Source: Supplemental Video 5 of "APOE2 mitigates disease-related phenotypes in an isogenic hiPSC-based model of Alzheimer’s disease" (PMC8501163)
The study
The authors compare neural cultures made from human induced pluripotent stem cells (hiPSCs) that carry familial Alzheimer's disease mutations and differ only in APOE genotype (APOE3 or gene-edited APOE2). Mixed cultures are dissociated and sorted magnetically by the surface marker CD44 into astrocytes (CD44-positive) and neurons (CD44-negative).

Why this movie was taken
It is part of the functional check of the sorted populations. The cells here come from the unedited APOE3/3 line with the PSEN1 A246E mutation. Green is Fluo-4, a dye that brightens when intracellular calcium rises; no stimulus is described. Printed labels name the cell type: the file opens on 'PSEN1 A246E E3/3 ASTROCYTE' and ends on 'PSEN1 A246E E3/3 NEURON', apparently two recordings one after the other in a single panel. Widefield fluorescence, 20x objective, one frame per second for 300 s per recording. The printed clock (min:s) reads 00:00 at the start and 04:59 at the end, and presumably restarts for the second recording. No scale bar seen.

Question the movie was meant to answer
What spontaneous calcium activity, if any, does each sorted population show, and does it differ between the two?

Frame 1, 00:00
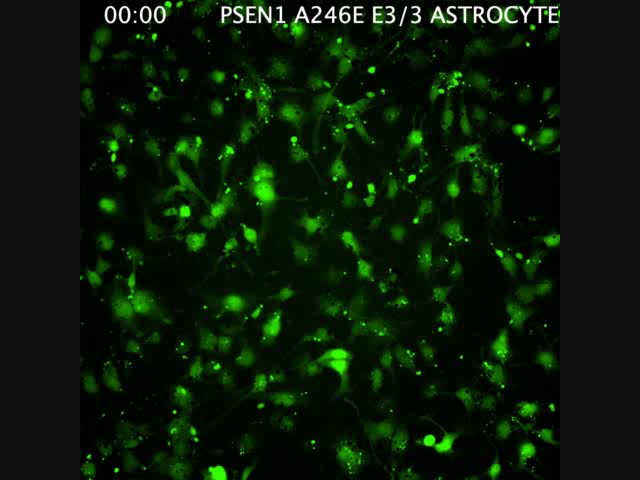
The CD44-sorted astrocytes carry Fluo-4 in their cytosol, so the movie can follow calcium in many individual cells at once. In astrocytes generally, transmitters such as ATP or glutamate act on Gq-coupled receptors, and IP3 then opens channels in the ER. Released calcium raises the cytosolic level over seconds, SERCA pumps return it to the ER, and gap junctions or released ATP can recruit neighbours. Neurons instead admit calcium mainly through voltage-gated channels and NMDA receptors when they fire, giving abrupt rises with slower decays. One frame per second can catch astrocyte transients and neuronal bursts, but not single spikes. Presenilin-1 is the catalytic core of γ-secretase, and its mutations have also been linked to altered ER calcium handling, though without a control line this movie cannot test that. With no stimulus, any change should be spontaneous.

At the start, the astrocytes form a scattered population of rounded to elongated somata, some extending processes toward neighbours. Their Fluo-4 signal varies widely: a few cells, including a closely apposed pair, are very bright beside many dim ones. This may reflect resting calcium, but equally dye loading, cell thickness or focus. The small bright puncta are probably compartmentalised dye or cell fragments. Activity cannot be judged until individual cells change.

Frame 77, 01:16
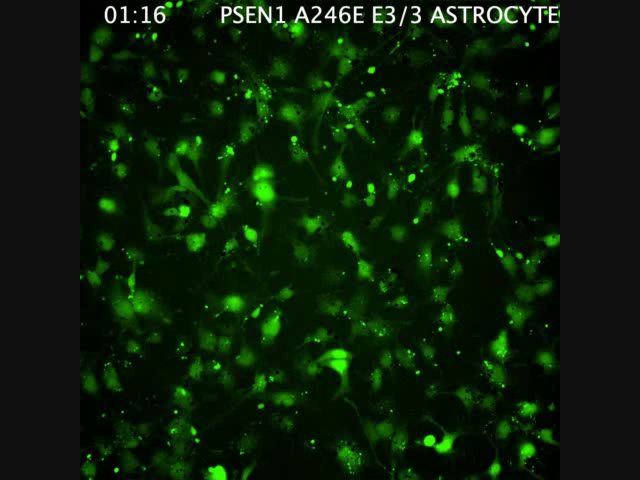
The sorted astrocytes keep their cell bodies quiet over these 76 seconds, but one thin process produces a local calcium transient. Lying beside a bright, tapering cell, it is barely visible until 00:30, roughly doubles its Fluo-4 signal by 00:32, stays high for about 12 s and is back near its starting level by 00:48. The adjacent somata do not change with it and the process does not move, so local calcium entry or a small ER release confined to the process fits better than a cell-wide event. Most astrocyte calcium events in mouse cortex likewise stay in small regions of the cell (PMC4632942).

No soma shows a clear calcium rise and fall. The brightest cells, including the closely apposed pair, remain bright and the dim ones dim, which makes it unlikely that the bright cells were caught mid-transient at the start and favours stable differences in dye content, thickness or resting calcium. SERCA and plasma-membrane pumps probably balance leak and entry at the soma. The slow diffuse rise between cells has no cellular boundary, so leaked dye or out-of-focus light explains it better than a calcium wave.

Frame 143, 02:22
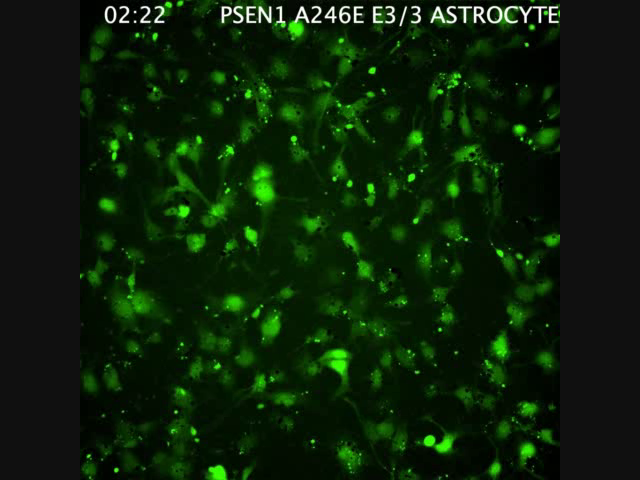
One sorted astrocyte now produces a spontaneous calcium transient in its soma, showing that whole cell bodies in this population can also respond. The cell, beside the bright rounded cell and its process-bearing partner, is still dim at 01:26, although the authors' arrow has marked it since 01:22. By 01:28 its Fluo-4 signal has about doubled, by 01:30 about half of the gain has gone, and by 01:36 it is back at baseline. A rise within 2 s and a recovery within about 8 s argue against drifting focus or slow dye leakage.

This time course fits a brief opening of IP3 receptors on the ER followed by SERCA and plasma-membrane pump clearance, but transient entry across the plasma membrane could look similar. No neighbour visibly follows, so gap-junction coupling or released ATP probably did not carry enough signal to recruit others. The cell stays at baseline through 02:22, so somatic activity appears sparse and cell-autonomous here.

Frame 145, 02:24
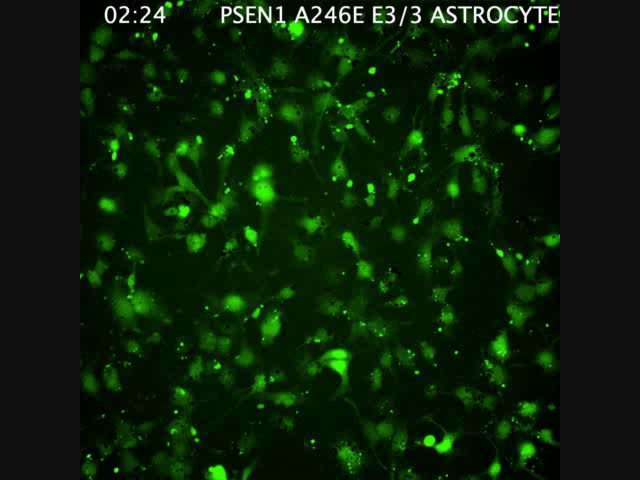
The sorted astrocytes did not visibly change over these two seconds: no soma gains or loses Fluo-4 signal beyond frame-to-frame flicker, and the closely apposed bright pair and its dim neighbours keep their relative levels. The faint patchy shift in the background does not follow any cell outline, so it is not a calcium signal.

Two seconds is long enough to reveal an abrupt, neuron-like calcium jump, and none occurs here. It is too short to exclude the slow foot of an astrocyte transient, which in other astrocyte preparations can build over several seconds. The cell that fired around 01:28 shows no second rise in this pair of frames. That fits pumps holding its cytosolic calcium at rest, but says little about whether its ER store has refilled or whether it can fire again.

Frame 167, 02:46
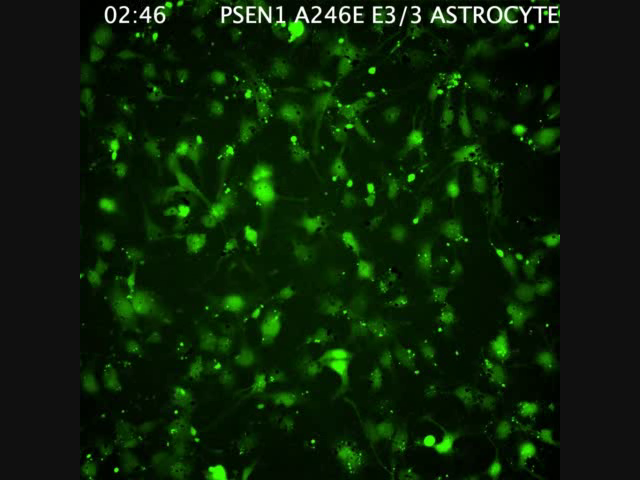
The sorted astrocytes remain at rest through these 22 seconds. No soma goes through a rise and fall of Fluo-4 larger than ordinary flicker, and the bright apposed pair, the bright rounded cell with its process-bearing partner, and the dim cells around them all hold their relative levels. The interval was followed every few seconds, so a somatic transient as slow as the one near 01:28 should have shown up. Its absence supports the view that spontaneous events in this population are sparse rather than simply missed.

The cell that fired has not visibly fired again almost 80 seconds later, so it shows no sign of a fast, regular oscillation. Probably IP3 stays below the level needed for regenerative ER release while pumps balance the leak. Events confined to thin processes, or lasting only a second or two, could still escape detection. The slightly crisper processes at 02:46 probably reflect image compression, not calcium entering them.

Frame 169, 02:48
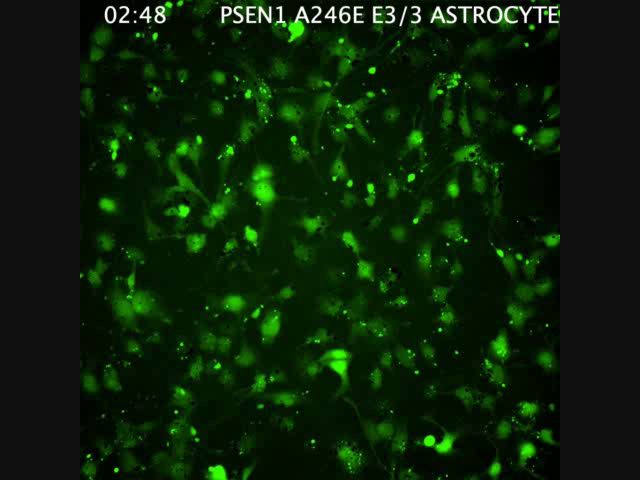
The sorted astrocytes stay at rest over these two seconds. The closely apposed bright pair, the large dim somata and the process-bearing cells all keep their relative Fluo-4 levels, so no cell has begun an abrupt calcium rise, and none is visibly recovering from one.

Fine processes and faint cell edges look blurrier than at 02:46, but they soften together across unconnected cells while the somata hold steady. Calcium leaving the processes would not be expected to do this in so many separate cells at once, so the change supports the earlier reading that the crispness at 02:46 came from compression. It also means that small calcium events confined to thin processes cannot be judged here. At the soma, calcium entry and leak are probably still matched by pump clearance, and the event near 01:28 remains the only clear somatic transient so far.

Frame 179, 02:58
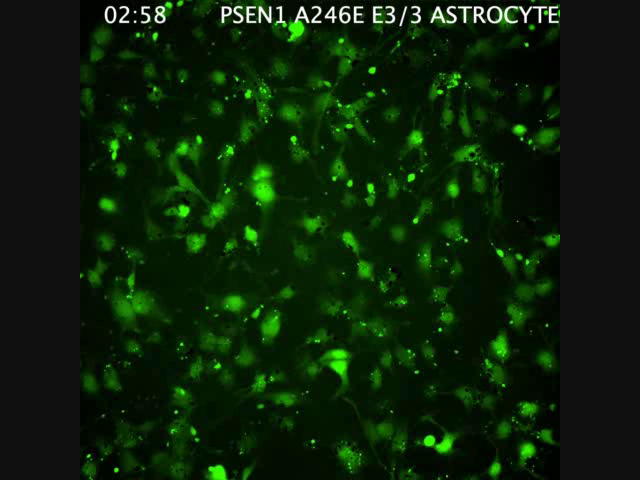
One sorted astrocyte now produces a calcium transient confined to the far end of its process. The cell is the process-bearing partner of the bright rounded cell, next to the astrocyte that fired at 01:28. Between 02:50 and 02:52 the broadened tip of its process nearly doubles in Fluo-4 signal, then falls steadily, with over half of the gain lost by 02:58. The rise and fall within seconds, in a fixed structure, fit calcium rather than movement.

The thin shaft between tip and soma does not brighten with it, and the soma shows no matching step, although its strong signal could hide a small one. A local IP3-driven release from ER in the tip, or entry through channels in its membrane, would explain an event that does not travel along the process. Pump clearance probably ends it, helped by diffusion into the shaft.

No soma shows a rise and recovery, and the cell that fired at 01:28 stays quiet some 90 seconds later. So the cell bodies remain mostly at rest while processes can signal on their own.

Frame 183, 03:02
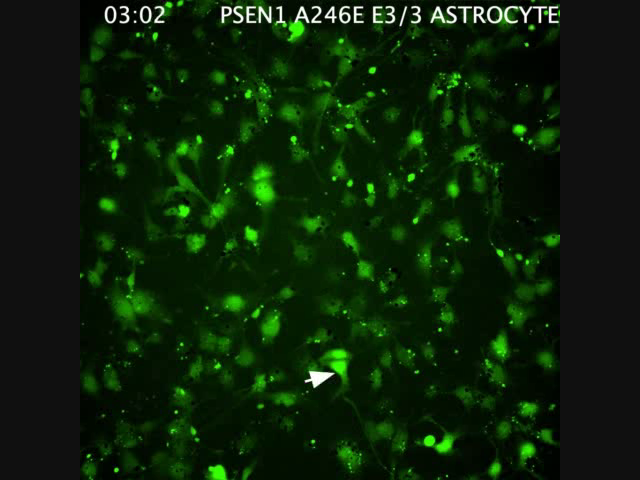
The closely apposed pair stays at its resting level over these four seconds, even though the authors' arrow now marks its tapering, process-bearing member. The soma's unsaturated margin and its dimmer process keep the same Fluo-4 level from 02:58 to 03:02, so no calcium rise is under way when the arrow appears. The earlier arrow, at the cell that fired near 01:28, was also in place before the rise, so an arrow alone is not evidence of a transient. The core of this soma is near the display ceiling, so the margin and process are the parts to watch.

The process tip that brightened at 02:52 is now almost back to baseline, about ten seconds after it rose. That completes a local transient with a decay much like that of the somatic event near 01:28, in keeping with pump clearance of a small calcium load. Neighbouring somata do not respond to it.

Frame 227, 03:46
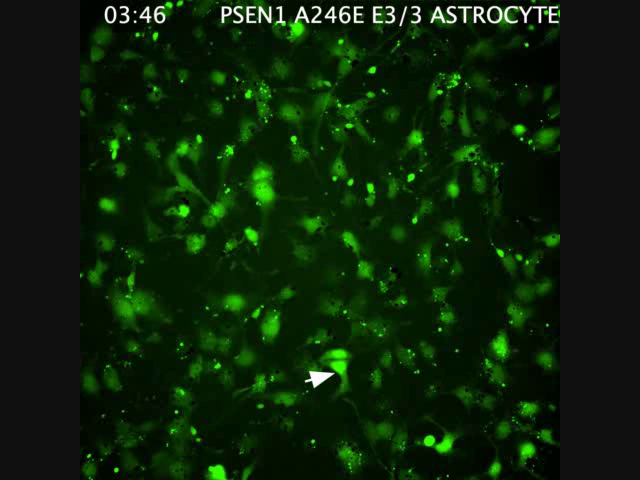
The arrowed astrocyte stays at rest for most of these 44 seconds: its soma keeps its level and its process stays much dimmer than the soma, so no transient has yet followed the arrow.

Activity appears in two other cells. A thin process leaving a bright, stippled soma brightens slowly from about 03:16, and by 03:46 its Fluo-4 signal is nearly twice its earlier level, while its soma holds steady. A rise over half a minute is far slower than the events at 01:28 and 02:52 and could reflect sustained entry into the process or repeated small releases, though the process filling or thickening is not excluded. Separately, a small elongated soma begins to brighten in the last few seconds.

A bright, angular cell remodels instead. Its upper corner becomes blunter, and from about 03:24 a thin link appears between it and the small dim cell beside it. The dim cell's signal does not change, so a growing or newly visible process is likelier than calcium passing between them.

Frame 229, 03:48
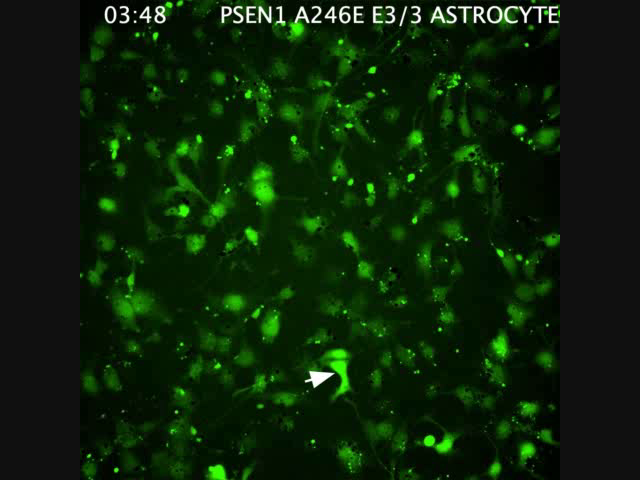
The arrowed astrocyte now raises its calcium abruptly, and its process leads. In two seconds Fluo-4 more than doubles along the stout process and spreads into the flared far end. The unsaturated margins of the soma gain only about a tenth in the same time. The core of the soma was already at the display ceiling and cannot be read, but the quiet margins suggest that the rise began in the process and had not yet filled the cell body.

Regenerative IP3-driven release from ER extending into the process would fit. Rapid entry across the process membrane could look the same, and the rise is fast enough that speed alone does not separate them.

The apposed partner's edges do not brighten, so there is no sign of transfer through gap junctions. The small elongated soma elsewhere continues the modest rise that began at about 03:46, but it started first and lies far from this cell with quiet cells between, so coincidence is likelier than spread. The recovery, still to come, will show whether this is a transient.

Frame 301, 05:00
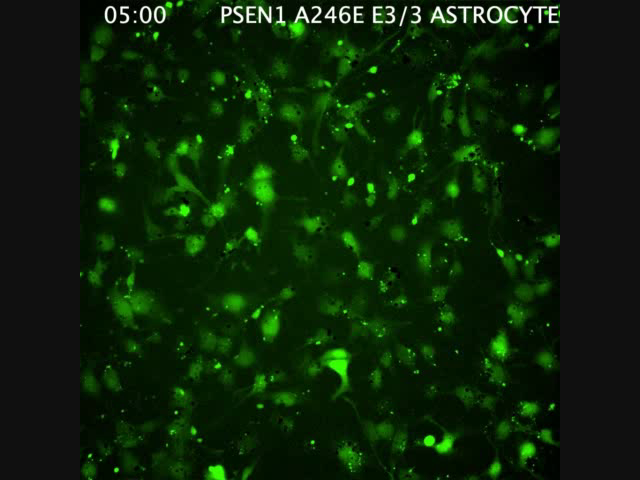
The arrowed astrocyte carries its calcium rise from process into soma and then partly recovers, which makes the rise at 03:48 a true spontaneous transient. The process peaks by about 03:52. The soma margins reach half their gain some 6 to 8 s after the process jump and peak near 04:00 to 04:04, so calcium, or the release that feeds it, moved toward the cell body. The process loses about half its gain by about 04:18, but is still above its old level at 05:00. This is far slower than the event near 01:28. Continued ER release, store-operated entry, a larger calcium load or dye buffering could prolong it. The apposed partner's edges change little, so this event stays in one cell.

Other astrocytes are active too. The small elongated soma peaks at about 03:52 to 03:58 and recovers by about 04:12. The slowly brightening thin process peaks near 04:04 and then fades. A broad dim soma brightens within two seconds at 04:12 and loses most of the gain by 04:16. A long thin process doubles its signal from about 04:28 and is still high near the end.

The sorted astrocytes therefore end with several scattered events, many in processes, but no visible wave or synchrony. The neurons are still to be seen.

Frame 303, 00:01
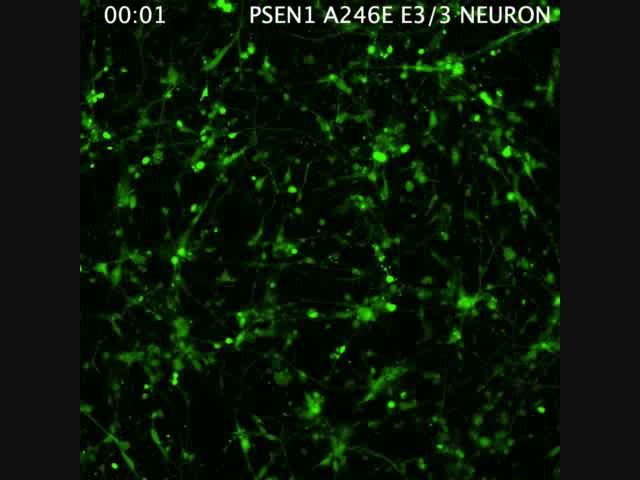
The movie now turns to the CD44-negative neurons in a separate recording with a restarted clock, so the change of scene is not a response by the astrocytes. These cells have smaller, more compact somata, many gathered in clusters, and long thin neurites run between the clusters. That architecture fits a neuronal network and gives signals a physical route between groups, although Fluo-4 cannot show whether those contacts are working synapses.

Fluo-4 is uneven here too: some small round cells are very bright beside dim somata and faint neurites. One moment cannot separate firing from high resting calcium, dye content or poor health, and brightness should not be compared between the two recordings. If these neurons fire in bursts, calcium entry through voltage-gated channels should raise Fluo-4 abruptly, with slower pump-driven recovery. Near-simultaneous rises in connected clusters would suggest synaptic drive, whereas isolated rises would fit intrinsic excitability. Neither can be judged yet.

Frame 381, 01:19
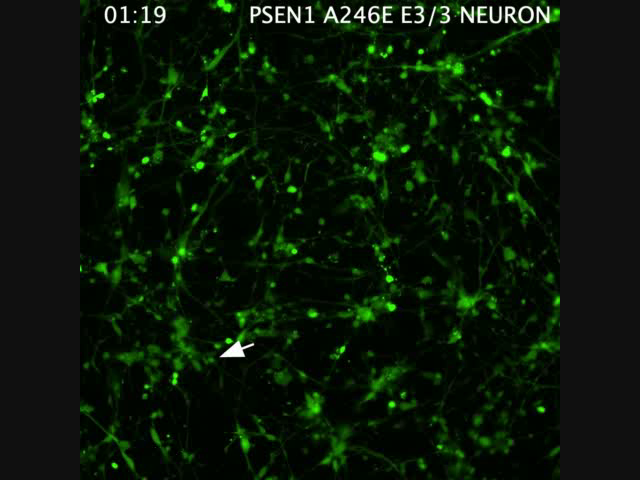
Several CD44-negative neurons fire spontaneous calcium transients in this first stretch. The clearest is the small cell at the authors' lower arrow, which is dim at 00:29, has doubled its Fluo-4 signal by 00:31, holds a plateau until about 00:55 and is back to baseline by 01:11, just before that arrow goes. A fine neurite leaving it lights up at the same time, while the dim cell touching it does not. A rise within 2 s fits calcium entry through voltage-gated channels during firing. The plateau of some 25 s suggests repeated firing or prolonged entry rather than one brief burst, though ER release could add to it.

The small cell at the upper arrow also rises, more weakly, at about 00:45 and stays raised until about 01:10. Away from the arrows, a small round cell pressed against an elongated one brightens at about 00:35 and again by 00:59, and others rise at about 00:39, 00:43 and 00:59. Small rises are timed only to within about 12 s because compression updates them late.

The cells rise at different moments and linked clusters do not brighten together, so this is scattered single-cell activity rather than a network burst.

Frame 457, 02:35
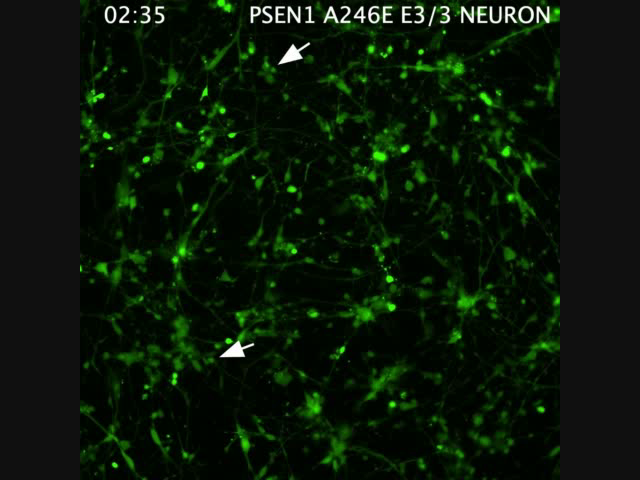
The CD44-negative neurons keep firing, and at least one now repeats. The small cell that fired at 00:31 rises again at about 02:13 to 02:15, more than doubling its Fluo-4 signal, holds it for some 15 s and is falling by 02:35, with its arrow already gone. The same abrupt rise, plateau and slow decay point to the same mechanism as before, probably a bout of firing with calcium entry, separated by a long quiet period.

Other cells join in independently. At about 01:23 a member of the compact cluster with radiating neurites brightens, a cell that had fired at about 00:39 rises a second time, and a further soma steps up. A small cell in the group at the newly placed upper arrow brightens and fades several times by modest amounts, while its neighbours in that group stay steady, so the fluctuation belongs to one cell. The cell at the other, long-standing arrow stays only slightly above its earliest level.

The bright round cells hold steady, which fits dye content or high resting calcium better than firing. Since active cells differ in timing and size, synaptically driven network bursting is still not supported.

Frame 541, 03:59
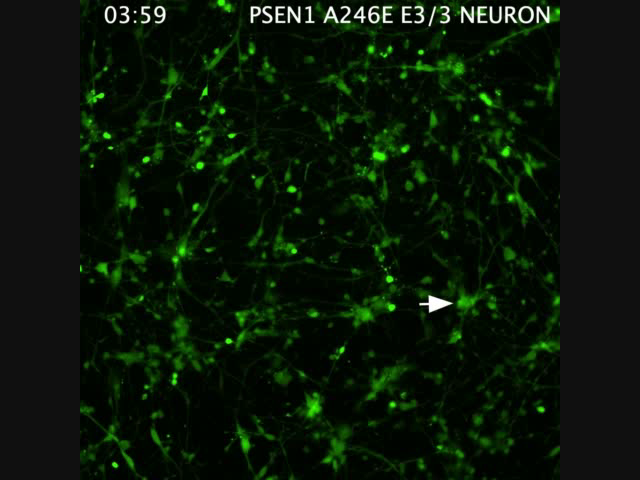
The CD44-negative neurons remain active over these 84 seconds, and repeated firing in single cells is now plain. The small cell that fired at 00:31 and 02:15 rises again at about 02:55 and once more at about 03:15 to 03:20, each time decaying afterwards, and is at baseline by 03:47. Its intervals are irregular, which fits intrinsic bursting or occasional synaptic input better than a fixed rhythm.

The small round cell beside the elongated one fires again at about 02:59 and 03:59. The cell at the long-standing arrow brightens clearly from about 03:33 and fades by 03:50 or so, as its arrow goes. A compact unarrowed cluster that had been steady flashes abruptly at 03:43, dips and brightens again by 03:59, as if one elongated member were firing twice. The cluster marked by the newer arrow begins to brighten at one edge just at 03:59, where a single soma stands out from steady neighbours.

Several cells rise close together near 02:59, but small rises are timed only to within about 12 s by compression, and other cells and clusters stay quiet. The physical links between groups therefore still come without visible network synchrony.

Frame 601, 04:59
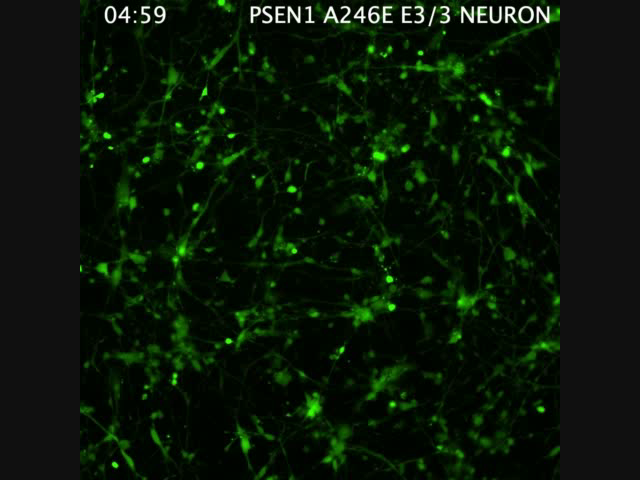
The CD44-negative neurons end the recording still firing in scattered cells. In the arrowed cluster with radiating neurites, one soma at the edge continues the rise that began near 03:59, peaks at about 04:11, falls back by about 04:39 and rises again from about 04:45. This may be what the arrow marks, and it shows that one cell within a clump can fire while its neighbours hold steady. The small cell that fired at 00:31 produces another abrupt transient at 04:27, stays high for about 16 s and is near baseline by 04:57.

The unarrowed compact cluster, which had flashed near 03:43 and 03:59, brightens once more at about 04:43 and then again over the last few seconds. Its brightness at the end is thus one of a series, although the recording stops before this last rise recovers.

Across five minutes, about a dozen neurons showed transients and several repeated them, the clearest rising within seconds and staying high or decaying over tens of seconds. No rise swept through linked clusters together, perhaps because synaptic drive is immature or weak. With no control line in this movie, it cannot say whether the PSEN1 mutation shapes this activity.

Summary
Both sorted populations are spontaneously active in single cells, against a background of many cells at rest. Astrocytes probably rise through IP3-driven ER release or local membrane entry, and neurons through voltage-gated entry during firing, though Fluo-4 cannot tell these sources apart.

In the astrocyte recording, about eight events were scattered over five minutes, around half of them confined to processes. A thin process rose at 00:30 and a process tip at 02:52, without their somata. One soma doubled its signal within 2 s at 01:28 and recovered by 01:36, and another brightened briefly at 04:12. The largest event began in a stout process at 03:48, reached the soma margins some 6 to 8 s later, and had not fully recovered at 05:00. The apposed partner did not follow.

In the neuron recording, about a dozen cells fired and several repeated. One small cell rose at 00:31, 02:15, about 02:55, about 03:15 to 03:20 and 04:27, with plateaus often lasting 10 to 25 s. A soma in a radiating cluster peaked near 04:11, and an unarrowed cluster flashed at 03:43, 03:59, 04:43 and at the end. Linked clusters did not brighten together.

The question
The movie answers the first part: both sorted populations show spontaneous calcium activity without any described stimulus.

They also differ in pattern in these two fields. The clear astrocyte events were single, often confined to a process, and variable in duration, from about 8 s to over a minute. Neuronal events were mostly somatic and, in several cells, repeated at irregular intervals. Neither population showed a wave, and the timing of active neurons was no more correlated than chance. The limits are one field per type, unequal cell shapes and densities, and compression that blurs the timing of small rises by up to about 12 s. So this is a difference in pattern here, not a measured rate for each cell type, and no effect of the PSEN1 mutation can be read.

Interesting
1. *A process that leads its soma.* At 03:48 the process jumped within 2 s, while the soma margins followed over the next several seconds. Release starting in the process and spreading to the cell body would explain it, and astrocyte events in mouse cortex are often restricted to small regions of the cell (PMC4632942). I am moderately confident, because the soma core was saturated. Faster, unsaturated imaging with IP3-receptor block or calcium-free medium would test it.

2. *Long, repeated plateaus in a neuron.* A rise within 2 s followed by a plateau of 10 to 25 s is longer than one brief burst should give. Sustained firing, L-type channel entry or added ER release could produce it. I am confident of the time course, not the cause. Tetrodotoxin, an L-type channel blocker and simultaneous electrical recording would separate these.

3. *No spread between touching cells.* The astrocyte partner at 03:48 and the dim cell beside the repeating neuron stayed quiet. Weak gap-junction coupling or ATP signalling in the astrocytes, and immature synapses in the neurons, are possible reasons. I am moderately sure, since the astrocyte partner's saturated core could hide a small rise. Other neuronal cultures can be highly synchronous (PMC9710137), so culture age may matter. Dye transfer, connexin-43 staining, synapse staining and recordings at later ages would test it.

